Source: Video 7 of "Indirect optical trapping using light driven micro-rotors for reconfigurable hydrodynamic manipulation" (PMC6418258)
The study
The authors hold small objects in water with holographic optical tweezers (1064 nm laser) and turn them as rotors. A camera tracks a separate target particle, and a 200 Hz feedback loop sets the rotor motion so that the resulting water flow should steer the target without laser light on it.

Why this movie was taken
It tests the method on a biological target. Target and rotors are all baker's yeast cells (fast-action dried yeast; no genotype given). Each of the two rotors is a ring of five optically trapped yeast cells; the target is a single untrapped cell, sedimented on the bottom surface. The set path is a circle of 1 µm radius. The target's orientation is not controlled. Single-panel brightfield view, no fluorescence. Overlays: orange circle, set path; blue dot, tracked target position (overlays may look grey in some frames). Printed clock from 0 min 0 s to 25 min 54 s, about 6 s between distinct frames (worked out from the clock). Scale bar 10 µm.

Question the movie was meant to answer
How does the target yeast cell move relative to the set path over time, and does anything else in the field change?

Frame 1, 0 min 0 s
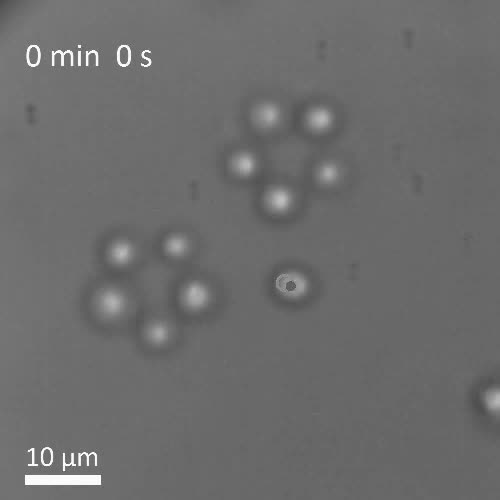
Every moving part here is a baker's yeast cell, an organism with no flagella and no means of swimming. A loose cell in water therefore moves only by Brownian motion, settling or flow. A yeast cell refracts light more strongly than water, so a focused laser can hold it. Ten trapped cells, each a few micrometres across, form two rings of five. Turning these rings drags water along, and at this scale viscosity dominates, so flow follows the rotors almost instantly and dies when they stop. The feedback must use that flow to cancel the target's random drift and carry it around a 1 µm circle. I estimate that an unsteered cell this size would wander up to about a micrometre in 6 s, comparable to the path's radius, so lasting confinement would be the real sign of control.

At the start, both rotors are complete, and the target sits alone on the bottom roughly 11–13 µm from the nearest cell of each. Its tracked position lies on or close to the set path. The target is slightly oval, with no clear bud, so its uncontrolled orientation could affect its drag and tracked centre. A bystander cell at the field edge may serve as a rough reference for drift. One frame cannot show rotation or steering.

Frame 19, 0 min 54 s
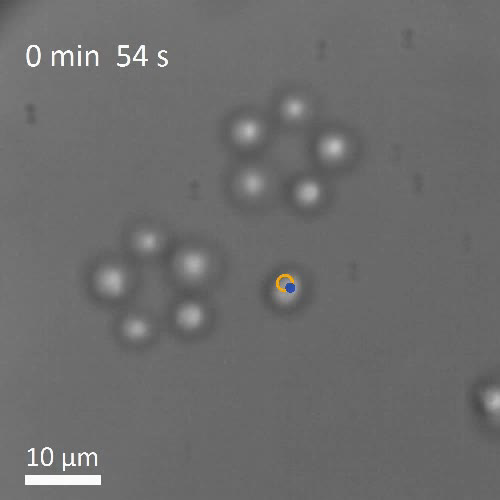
Both rotors are now visibly working. Each five-cell ring stays intact while its cells take new places around the centre: a large cell in the ring beside the target goes from the far side to the near side, back and round again. The sampling is too sparse to give speed or direction.

The target cell stays within roughly 1.5 µm of the path centre. By my estimate, an unsteered cell would typically wander about 3 µm in 54 s, so the flow is probably opposing its Brownian drift. Loose tethering to the glass could also limit it, though its long axis swings by roughly a quarter turn within the first 9 s, so it is not firmly stuck.

The tracked position jitters back and forth along the path's side away from the neighbouring rotor, with a net advance of only about a tenth of a circuit, toward the side farthest from the upper rotor. It does not always match the oval body's centre, so some of this motion may be tracking error. The bystander stays still, arguing against stage drift, but it is probably adhered and cannot report flow.

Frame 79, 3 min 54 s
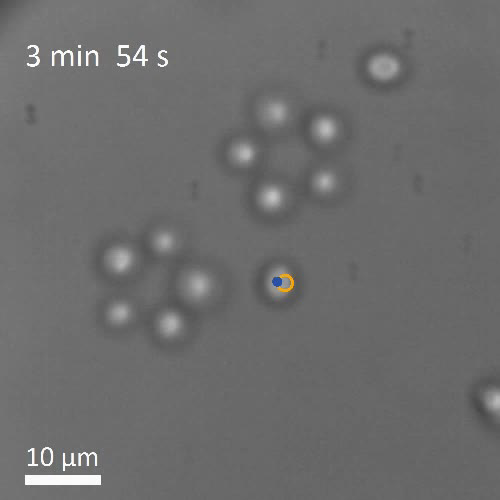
The target cell is now being carried around its path, not merely held near it. Its tracked position passes along the side of the circle facing away from the upper rotor, then up onto the side facing the neighbouring rotor. This covers a little under half a circuit in three minutes, with a small reversal late on, and ends about 1 µm from the path centre. By my earlier estimate, free diffusion would typically take it about 5 µm away, without following this arc. The body moves with the marker, so tracking error or a tether alone is unlikely; the rotor flow is probably steering it against Brownian drift. Both rings stay intact and keep turning.

A second loose yeast cell enters beyond the upper rotor. It travels about 7 µm toward the rotors in 30 s, then less than 1 µm in the next 30 s while its long axis turns. The fast phase exceeds likely diffusion, so flow probably carried it; why it slowed is unclear. Nothing visibly steers this cell.

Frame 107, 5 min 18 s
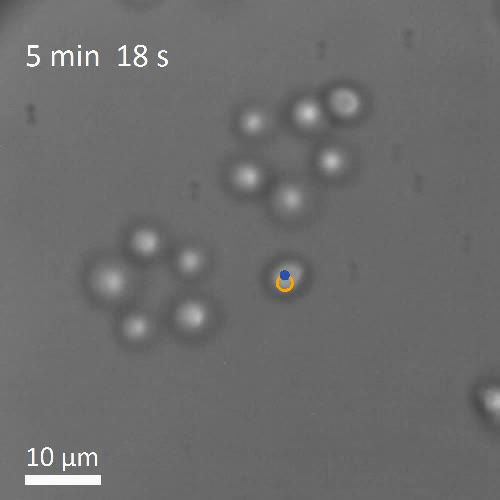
The target cell is steered steadily onward, adding about a quarter circuit in the same direction, from the side of the path facing its neighbouring rotor to the side facing the upper rotor. The marker stays near 1 µm from the path centre, and the body shifts with it while its long axis tilts. Slow, one-way progress over 84 s, where I estimate free diffusion of nearly 4 µm, strengthens the case that rotor flow is guiding the cell. Uncontrolled turning has not stopped this.

The second loose yeast cell first lingers, then moves about 5 µm in 15 s to the outer edge of the upper ring. That again exceeds likely diffusion, so rotor flow probably carried it; light could pull it directly only very close to a trap. It then stays near the rim while ring cells change places beside it, and all five remain trapped. This intruder could distort the local flow, but the target shows no visible disturbance yet.

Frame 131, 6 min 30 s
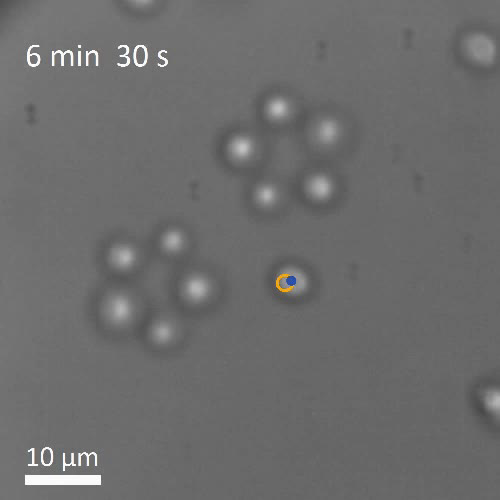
The rotor flow carries the target cell about another fifth of a circuit in the same direction, from the side of the path facing the upper rotor to the side facing away from its neighbouring rotor. In all it has covered roughly nine tenths of the circle. The marker dips toward the path centre twice, near 5 min 42 s and 6 min 18 s, and each time returns to near 1 µm, whereas I estimate an unsteered cell would wander 3–4 µm in 72 s. The body moves with it by about 1.4 µm, slightly more than the marker, while its long axis turns, so turning alone cannot explain the shift.

The intruder swings back and forth along the upper rotor's rim in steps of several micrometres, too fast for diffusion, then is gone from view at 5 min 42 s. In the preceding frame a bright crescent partly wraps one trapped cell, so it probably changed depth rather than being flung away in the plane; flow or the pull of a trap could have done this. The first marker dip follows within seconds, but the second has no such visitor, so a causal link is unclear. A newcomer is already at the far edge at 5 min 36 s, while the intruder is still on the rim, so it is a different cell; it drifts slowly inward. Both five-cell rings remain intact and keep turning.

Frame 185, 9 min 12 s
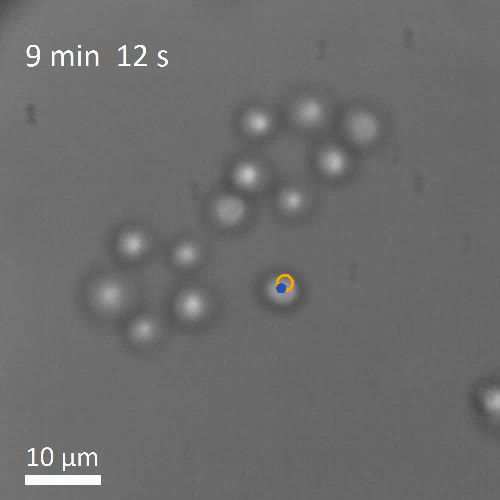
The rotor flow completes the target cell's first full circuit and takes it into a second. Over 162 s it advances nearly two fifths of a lap, from the side of the path facing away from its neighbouring rotor, past the side farthest from the upper rotor, and partway back toward its neighbour, making about 1.3 laps since the start. Its marker stays near 1 µm from the path centre, while I estimate free diffusion would carry it 5 µm or more. The body shifts about 2 µm with the marker, so turning alone cannot explain the motion.

Two loose cells, both already at the field's margins at 6 min 30 s, approach the upper rotor and speed up as they near it, as expected if its flow is stronger close by. By the end they sit at opposite sides of its rim, one between the rotors. They were probably swept around it in the same sense, though the sampling leaves identity and direction uncertain. What draws them inward is unclear. Both rings keep their five cells, and the target shows no obvious disturbance.

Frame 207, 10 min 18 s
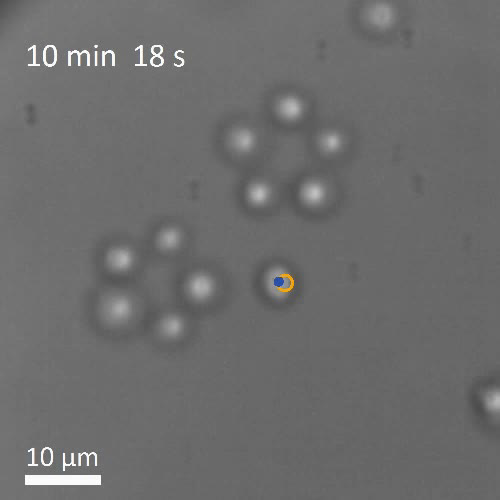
The rotor flow keeps steering the target cell on its second lap. Over 66 s it advances roughly a fifth of a circuit in the same direction, along the side of the path facing its neighbouring rotor and toward the side facing the upper rotor. Its marker stays near 1 µm from the path centre and the body shifts with it, whereas I estimate an unsteered cell would wander over 3 µm.

The two visitors of the upper rotor first travel round its rim together, staying on roughly opposite sides, as cells carried by one turning flow would. By 9 min 18 s the cell from the outer rim has reached the far side and blurred; it is gone 3 s later. The cell from between the rotors passes about 9 µm from the target, continues to the outer rim, moves back and forth there, blurs at 9 min 33 s and is gone by 9 min 36 s. Blurring before loss suggests both left the focal depth rather than being flung sideways. Each ring keeps five cells in the same order of size and brightness, so an exchange is unlikely. The target's path shows no jump as the visitors pass and go, so feedback may be absorbing such disturbances. Another loose cell appears at the far edge at 9 min 33 s, while the second visitor is still present, and drifts slowly inward.

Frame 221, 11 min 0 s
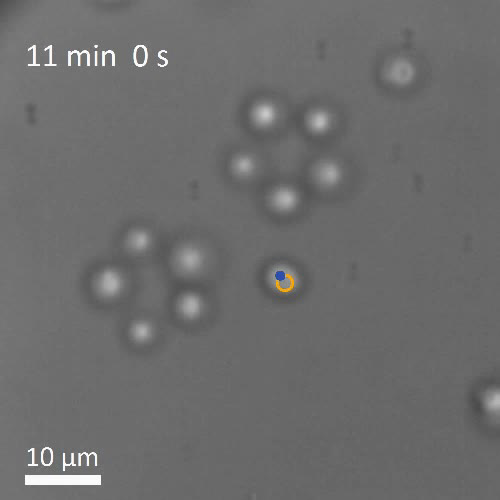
The rotor flow keeps the target cell moving on its second lap at much the same pace, by roughly an eighth of a circuit in 42 s, from the side of the path facing its neighbouring rotor toward the side facing the upper rotor. The tracked point wavers by about a tenth of a lap near 10 min 48 s before settling, probably Brownian noise or a correction. It stays about 1 µm from the path centre, against an unsteered wander I estimate at nearly 3 µm. The body shifts by almost 1 µm and its long axis tilts, so it is transported while it turns.

The incoming loose cell is a useful contrast: it travels about 7 µm in 30 s, partly around the upper rotor and partly inward, then nearly stops. That pace suggests it rides the flow, and the stall may reflect a change in rotor drive. Flow is thus probably tuned only at the target, although the target's place on the bottom, where drag is greater, could also limit its movement. Both rings keep five cells.

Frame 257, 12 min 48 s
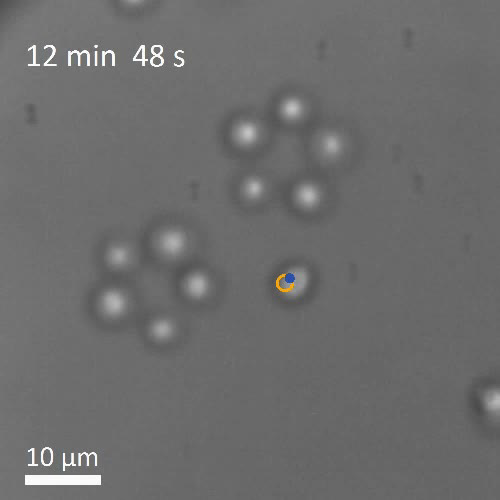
The rotor flow keeps the target cell confined and moves its tracked point about another fifth of a circuit in the same direction, past the part of the path facing the upper rotor. The marker stays about 1 µm from the path centre over 108 s, against an unsteered wander I estimate at about 4 µm.

The body, however, does not follow the marker faithfully. Between 11 min 36 s and 11 min 54 s it shifts roughly 1 µm to the marker's other side, while the marker wobbles by about half a micrometre and ends almost where it began, and the two remain offset. The oval cell has probably turned or tilted around an off-centre tracked point; feedback holds that point but not orientation. A smooth marker path, used earlier as evidence of no disturbance, can therefore hide body motion.

During that swing, the loose cell speeds up from about 1 to 5 µm per 18 s and reaches the upper rotor's rim. It then moves about 8 µm along the rim within 3 s, sweeps back to the far side and is gone by 12 min 9 s, probably carried by flow and then out of focus. Whether it caused the swing is unclear. Both rings keep five cells.

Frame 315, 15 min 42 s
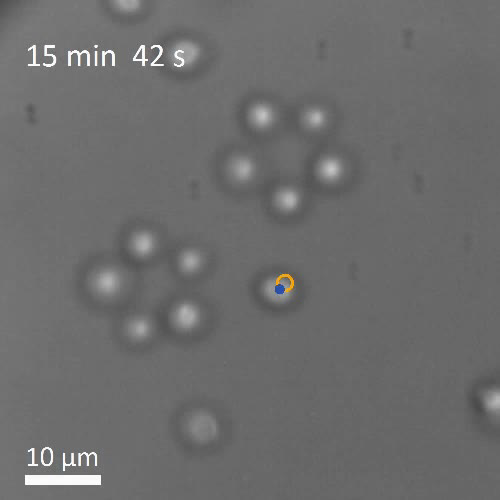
The rotor flow carries the target cell another half circuit in 174 s, from the side of the path facing the upper rotor, past the sides farthest from its neighbour and then from the upper rotor, and back toward its neighbour. This completes one lap in the 6.5 min since 9 min 12 s, and about 2.3 laps since the start. I see no sustained reversal, only brief slips, and the tracked point stays near 1 µm from the centre, where free diffusion could carry it about 5 µm by my estimate.

The body follows this time, shifting about 2 µm. Its centre mostly lies outside the tracked point while its long axis turns, and the two nearly align at the end. The earlier mismatch thus looks temporary, supporting real transport with orientation left free.

Two loose cells move steadily inward: one toward the upper rotor, the other about 12 µm in from the margin beyond the neighbouring rotor. The latter's persistent travel suggests flow. Another cell appears at the far edge. Both rings keep five cells.

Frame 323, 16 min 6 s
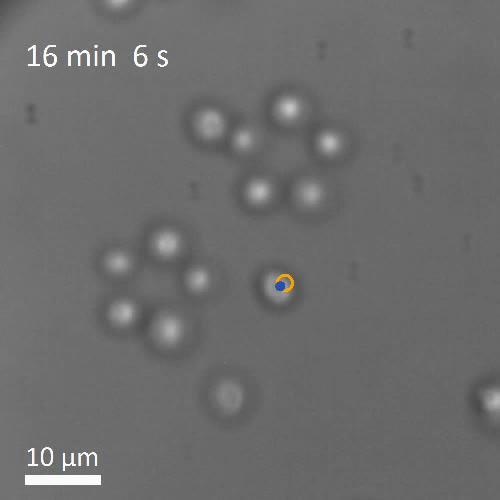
The rotor flow moves the target cell by a small step at its usual slow pace while carrying another cell quickly past the upper rotor. The tracked point advances only about a twentieth of a circuit in 24 s, along the side of the path facing its neighbouring rotor; its average pace would give about the same, so this is no clear slowdown. It ends slightly inside the path, where I estimate an unsteered cell would wander about 2 µm. The body hardly shifts and its long axis seems to turn, so turning may account for much of this small step.

The loose cell near the upper rotor first covers about 7 µm in 21 s, then about 6 µm in 3 s, changing course to run along the rim and ending almost against a trapped cell. The motion along the rim points to flow rather than capture by a trap, and suggests the flow is much stronger close to the ring. The target shows no jump.

The other loose cell moves about 5 µm nearer the target, slowing late. Both rings keep five cells.

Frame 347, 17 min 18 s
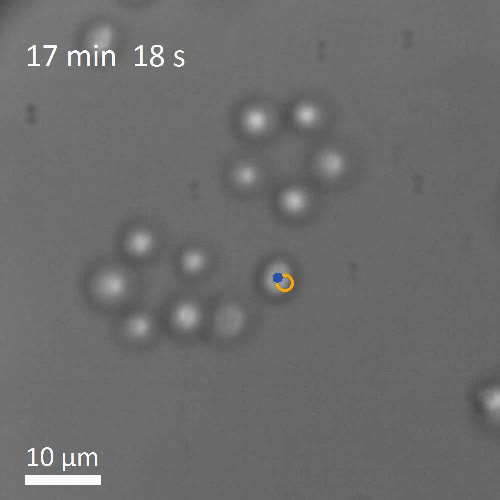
The rotor flow keeps steering the target cell, advancing it about a fifth of a circuit in the same direction over 72 s, along the side of the path facing its neighbouring rotor and toward the upper rotor. The marker ends slightly outside the path, about 1.2 µm from its centre. The body also moves about 1 µm; its long axis first lies across toward the neighbouring rotor, then swings roughly a quarter turn, so orientation remains free.

The loose cell below the neighbouring rotor reaches its rim, then is swept to the rotor's far side by 16 min 54 s. It pauses for a few seconds, turns back, passes below the rotor again and ends on the target-facing side, covering up to about 9 µm in 3 s. This change of direction along the rim suggests that the rotor itself reversed, as feedback steering would require. The cell ends only about 8 µm from the target, yet the marker shows no jump.

The upper rotor's visitor sweeps about 13 µm along the rim to the side between the rotors in 3 s, then blurs around a trapped cell and is gone within another 9 s, probably by changing depth. A newcomer drifts about 4–5 µm inward from the edge. Both rings keep five cells.

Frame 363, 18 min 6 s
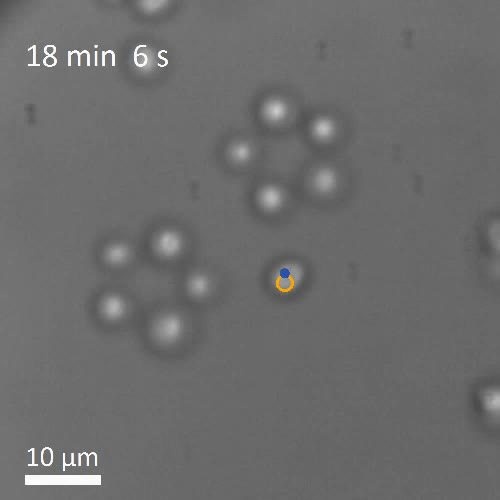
The rotor flow steers the target cell on through its third lap, advancing its tracked point about a seventh of a circuit in the same direction over 48 s, onto the side of the path facing the upper rotor. The marker lies slightly outside the path, about 1.3 µm from its centre, where I estimate an unsteered cell would wander nearly 3 µm. The body shifts about 1 µm while its long axis swings by up to a quarter turn, so transport and free rotation again combine.

The loose cell at the neighbouring rotor moves about 11 µm along its target-facing side in 9 s, then comes back about 7 µm in 3 s, again as if the rotor reversed. It is gone from the rim 3 s later, with only a faint, wide ring beside the trapped cells at 17 min 36 s, so it probably left the focal depth. The target shows no jump as it passes about 7 µm away. Both rings keep five cells in the same order of size and brightness, so an exchange is unlikely.

The newcomer drifts steadily about 6 µm toward the upper rotor, beyond likely diffusion, with another cell following at the field edge. A further pair, or perhaps a budded cell, appears at the opposite margin.

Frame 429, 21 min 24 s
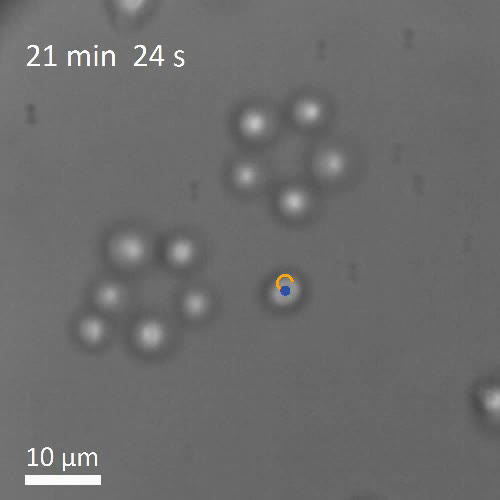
The rotor flow carries the target cell about another half circuit in the same direction over 198 s, from the side of the path facing the upper rotor, past the side facing away from its neighbour, to the side farthest from the upper rotor. It finishes its third lap near 20 min and starts a fourth. Around 20 min 18 s the tracked point slips back by roughly an eighth of a circuit while the body keeps moving forward, so the slip is probably a tracking shift as the oval cell turned. The marker ends about 1 µm from the path centre, where I estimate free diffusion would reach 5–6 µm.

Two loose cells drift in past the upper rotor. One crosses to the neighbouring rotor, turns into a faint, wide ring against its trapped cells at 20 min 0 s and is gone by 20 min 6 s. The other sweeps round the upper rotor, passing about 7 µm from the target, then becomes a similar wide ring around a trapped cell and is gone by 20 min 12 s. Both probably left the focal depth beside the rings. The marker's slip comes seconds later; a link is possible but unproven.

A third cell, a newcomer from the margin, is drawn to the neighbouring rotor and swept to its far side, then shifts several micrometres along the rim and back, so flow rather than a fixed trap holds it there. Another passes the bystander by the field edge, covering 10 µm in 33 s, while the bystander stays put, supporting that it is adhered. Both rings keep five cells.

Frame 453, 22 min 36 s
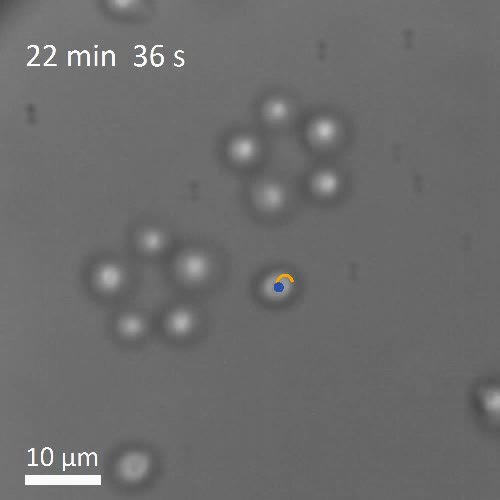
The rotor flow keeps carrying the target cell slowly the same way round its fourth lap: the tracked point advances about a sixth of a circuit in 72 s, from the side of the path farthest from the upper rotor onto the side facing its neighbouring rotor. It slips back slightly near 22 min 12 s, then recovers, and ends about 1 µm from the path centre, against an unsteered wander I estimate at 3–4 µm. The body ends about 1 µm along with it, so this is real transport. The outline changes from nearly round to clearly oval and its long axis swings, so the cell probably also tips out of the focal plane.

The sixth cell shifts once more along the neighbouring rotor's rim and is gone within 6 s, so it was not stably trapped. The five ring cells keep the same order of size and brightness, which makes a swap unlikely. Another loose cell enters beyond that rotor and drifts roughly 4 µm inward in 24 s, probably with flow. Both rings keep five cells.

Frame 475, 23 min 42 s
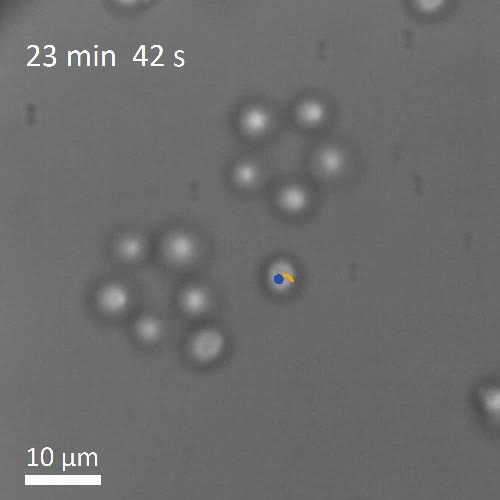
The rotor flow carries the target cell on through its fourth lap, about a sixth of a circuit in 66 s, from the side of the path facing its neighbouring rotor toward the side facing the upper rotor. The tracked point slips back slightly near 23 min 9 s, then advances, staying about 1 µm from the path centre against an unsteered wander I estimate at over 3 µm. The body ends about 1.4 µm along. Its long axis swings sharply between 23 min 21 s and 23 min 30 s while the marker barely moves, so orientation remains free.

The loose cell drifts toward the neighbouring rotor, speeding up to about 3 µm per 12 s. It then slows while that ring shows almost the same arrangement 9 s apart, suggesting a pause in drive, though whole laps are possible. Next it covers about 8–9 µm in 12 s to the rim, probably swept by flow. The target's swing came first, so that rapid sweep did not cause it. Both rings keep five cells; another cell appears beyond the upper rotor.

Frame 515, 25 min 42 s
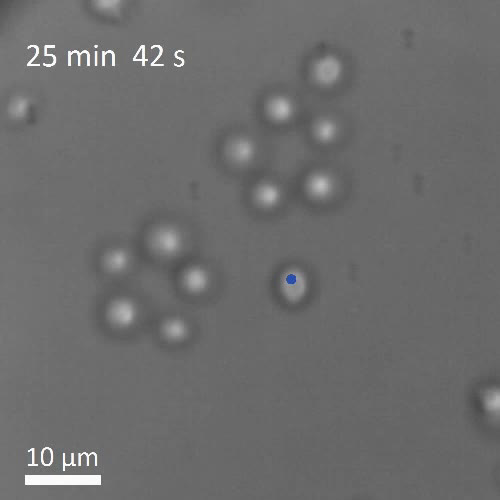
The rotor flow carries the target cell over the side of the path facing the upper rotor and onto the side facing away from its neighbouring rotor. The tracked point advances roughly a third of a circuit in 120 s without visible reversal, slowing at the end, whereas I estimate free diffusion would reach over 4 µm. The body moves almost 2 µm with it, so this is real transport. By the end the tracked point sits toward one end of the oval, which orientation left free could explain. The drawn arc ahead of the cell shrinks and vanishes; if it marks the remaining path, this lap is finished, near where steering began.

The neighbouring rotor's visitor appears on its far side, then back below it, blurred, and is gone by 24 min 42 s, probably swept out of focus. The loose cell beyond the upper rotor approaches unevenly, then covers about 7 µm in the last 21 s to the rim, again suggesting stronger flow close in. The target shows no jump. Both rings keep five cells.

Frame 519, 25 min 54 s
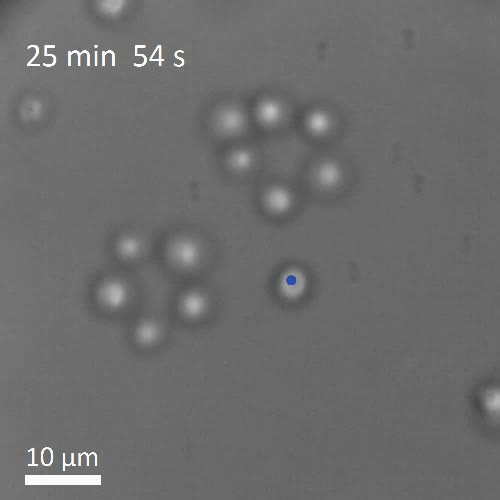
The rotor flow now mainly holds the target cell near the end of its lap instead of carrying it onward. The tracked point jitters by about half a micrometre and ends almost where it was, against an unsteered wander I estimate at about 1.4 µm in 12 s. The body shifts only slightly, but its outline becomes rounder, so the oval cell is probably tipping on end. A scrap of arc shows beside the marker at 25 min 45 s, so the arc I reported as vanished was probably partly hidden beneath it.

Meanwhile, the upper rotor's visitor sweeps about 14 µm around the outer rim in bursts: about 6 µm in 3 s, a near stop, then about 7 µm in 3 s, and blurs as it goes. Such bursts suggest flow varying with the feedback drive. The target shows no matching jump. A cell at the far margin drifts inward and blurs, probably changing depth; both rings keep five cells.

Overall, the target completes about four laps (3.9) in 26 min, at roughly 6.5 min each, where I estimate free diffusion would reach about 16 µm.

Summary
Yeast cannot swim, so the untrapped target moves only by Brownian motion, settling or flow. Two rings of five trapped cells turn and drag water past it; at this viscosity-dominated scale, flow changes almost instantly, so feedback can oppose each random step.

The target advances only about a tenth of a lap in the first 54 s, then travels steadily in that same direction with brief slips: about 0.92 lap by 6 min 30 s, 1.3 by 9 min 12 s, 2.3 by 15 min 42 s, 3.2 by 21 min 24 s and 3.9 at the end. That is about four laps at 6.5 min each, or roughly 1 µm per minute along the path. Its long axis turns and tips throughout.

Both rings keep the same five cells, judged by their order of size and brightness. From about 2 min 40 s, loose cells drift in, speed up near the rings and skirt their rims, sometimes back and forth. Several blur beside a trapped cell before they disappear.

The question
The target follows the set circle. Its tracked point is typically 1.0 µm from the centre, mostly within 0.7–1.3 µm, with rare excursions from about 0.3 to 1.6 µm. I estimate free diffusion would reach about 16 µm in 26 min. The body circles with the marker on an orbit of about the same radius, so cell turning alone cannot explain the motion. Much else changes: loose cells come and go, while the edge bystander moves by no more than about 0.1 µm.

The movie answers the movement question clearly. It answers the cause only partly, because there is no rotor-off control in it and flow is not measured directly.

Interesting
1. *The tracked point is not always the cell centre.* Around 11 min 36 s to 11 min 54 s, the body swings about 1 µm past a marker that ends almost where it began; around 20 min 18 s the marker slips back while the body does not. Turning or tipping of an oval cell probably explains this (moderately sure). Fitting the full outline, or using spherical beads, would separate rotation from transport.

2. *Loose cells keep moving toward the rings and then leave focus there.* Their mean inward drift rises from about 0.08 µm/s at 25–32 µm from a ring's centre to about 0.2 µm/s at 13–16 µm, although cells that leave the field may be under-counted. Acceleration and reversals along the rims suggest rotor flow (fairly sure), but plain rotation would not draw cells inward. Inward flow near the bottom with vertical flow at the rings, from recirculation or laser-driven convection, would fit both signs; pull and push by the trap light could explain the loss of focus beside a trapped cell (unsure). Tracer beads imaged at several depths with rotors on, traps on but still, and laser off would distinguish these.

3. *No steady bud growth is evident in the target or ring cells over 26 min.* They could be dead, dormant, starved or merely between buds; small buds could also be missed (very unsure). In another study, growing baker's yeast took about 114 min between buds, and 15 min in a 1064 nm trap was tolerated at 19 mW but killed half or more of the cells at 76–95 mW [PMC5712812]; the power per trap is not known here. The target's mechanical behaviour does not reveal viability. A membrane-integrity dye and outgrowth in medium, comparing trapped, steered and unexposed cells, would test survival and any laser damage.

